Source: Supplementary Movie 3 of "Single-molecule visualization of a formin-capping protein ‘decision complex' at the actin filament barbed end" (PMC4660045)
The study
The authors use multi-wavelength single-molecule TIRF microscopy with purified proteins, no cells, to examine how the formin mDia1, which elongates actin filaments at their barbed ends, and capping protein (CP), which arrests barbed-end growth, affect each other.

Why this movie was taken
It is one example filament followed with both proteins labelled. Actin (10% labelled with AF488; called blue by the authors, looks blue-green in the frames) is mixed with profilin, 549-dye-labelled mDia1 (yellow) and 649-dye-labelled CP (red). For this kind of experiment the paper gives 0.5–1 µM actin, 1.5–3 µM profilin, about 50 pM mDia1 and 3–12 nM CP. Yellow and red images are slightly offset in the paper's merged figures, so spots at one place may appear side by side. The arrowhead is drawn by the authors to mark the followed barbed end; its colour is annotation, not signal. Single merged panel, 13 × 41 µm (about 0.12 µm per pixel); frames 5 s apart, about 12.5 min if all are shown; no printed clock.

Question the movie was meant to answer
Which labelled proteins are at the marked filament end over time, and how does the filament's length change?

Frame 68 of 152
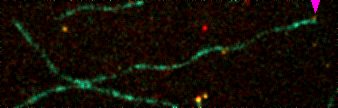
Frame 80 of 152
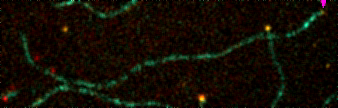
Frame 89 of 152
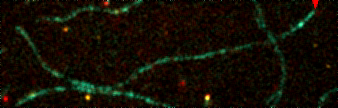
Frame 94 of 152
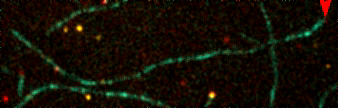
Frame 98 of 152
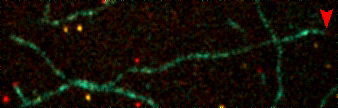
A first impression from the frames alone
MDia1 leaves the CP-occupied end by sliding back and forth on its own filament rather than falling off. Frames: mDia1 is at the tip in frame 82, is absent there 5 s later, and mDia1 lies on the shaft about 1, 2, 3.6, 2.5 and 4.4 µm behind the tip (clear on the shaft in frame 87) before it is lost. CP signal recurs beyond the tip afterwards. Knowledge: FH2 dimers encircle actin, and the notes cite other work where CP-displaced mDia1 diffuses along filaments. Inference: CP weakened the end-binding contacts without opening the ring, so mDia1 could in principle return to an end. mDia1 also contacts the shaft at other times (for example frames 68 and 78), so an unrelated molecule arriving as the tip dye vanished is not fully excluded.

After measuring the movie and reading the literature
Displaced formin slides back along its own filament
In one departure, after capping protein had stopped the filament, the formin left the tip and moved about 4 µm back along the same filament over roughly 25 seconds before vanishing, an instance of the sliding this paper already reports.

A formin that has been growing a filament shares the tip with capping protein for about 330 s in this movie. How does it leave? The first reader saw it move back along its own filament in frames 82-88. For this one departure the pixels agree. After straightening the filament and registering frames on its fixed actin speckle, an mDia1-coloured spot is at the tip in frame 80, faint in 82, then 0.85, 2.06, 3.51, 2.66 and 4.23 µm back in frames 83-87, and gone at 88. A second script makes the same 5 of 5 detections, and 0 of 93 other frames pass a lower threshold in that stretch. The detector finds shaft spots further back, so its silence is informative. The spot moves 0.85-1.89 µm per frame in the laboratory frame while glass-bound spots stay put, and its brightness cannot be told from the tip's.

What speaks against it comes first from the tip: its signal is weak in 81 and 82, so identity across the gap is inferred. An unrelated landing would need to fall within 1 µm of the tip at that moment; the observed arrival rate makes this about 1% at most, and I allow 4%. Transfer from the crossing filament fails because its formin is still on its own tip in frame 82.

The cause and the ring are untested here. 'Back and forth' is a single reversal, and a closed ring or a possible return cannot be seen in this event. The no-CP movie was viewed but not scored.

This is ordinary for the paper. It reports sliding in 43% of 63 measurable departures, measures the diffusion, shows recapture, and draws a sliding ring in Fig. 5b. Two of three other CP movies show it, though two were chosen by the authors for that; Movie 4 shows no clear track.

One small point is left. This filament is the paper's Fig. 3b example of abrupt loss. The plotted signal is from a box at the end, which drops whether the molecule falls off or slides. Supplementary Fig. 5 shows the same for the Movie 5 slider. The movie supports the authors' conclusion that loss from the end was dissociation, not bleaching.

The steps are large, 0.15-0.25 µm²/s against 0.029, but with one post hoc track and realistic position error the least extreme version is not significant. Low interest overall.

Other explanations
1. An unrelated mDia1 lands as the tip molecule leaves (about 4%, a judgement). Three shaft arrivals in 98 frames over 9.5 µm give 0.003 per µm per frame, about 0.01 within 1 µm and three frames at the upper end; I keep 4% because the tip signal is weak in 81-82 and only three arrivals set the rate.
2. Handed over from the crossing filament (under 1%): its formin is still on its own tip in frame 82.
3. CP, speckle, noise or compression (under 1%): two-colour signature, 0 of 93 false positives; a red-only spot at 8 µm in frame 85 is separated by colour.
4. Stuck to glass (under 1%): lab steps of 0.85-1.89 µm.

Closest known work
PMC4660045 (source, opened): nearest; same protein, CP displacement, bidirectional sliding, recapture and ring drawing. All that is left as new is that the Fig. 3b filament is itself a slider.
PMC9816646 (passages opened): EM of mDia1 FH2 dimers encircling the filament body without CP; cites the source for 1D diffusion; static.
PMC4660058 (opened; 'slid', 'diffus', 'side of' found nothing): companion CP-formin end complex.
PMC10326068 (opened; 'slid', 'diffus' found only Methods text): formin, CP, twinfilin at ends.
Daam1 sliding (source's ref. 31): known only through the source; two searches did not find it.

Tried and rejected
Simple unmixing (green minus 1.41 × blue) went negative on bright actin, so I subtracted each position's time median. Unregistered distances were replaced by registered ones but are reported. Raw tip photometry had only 9 usable frames, replaced by the comparison in a check. Automated CP positions in Movie 6 stuck at the search-box edge and are not used. No continuation was found after frame 87; weak yellow near 12 µm in 88-95 was not linked. Correction to my first draft: non-event frames number 93, not 91.

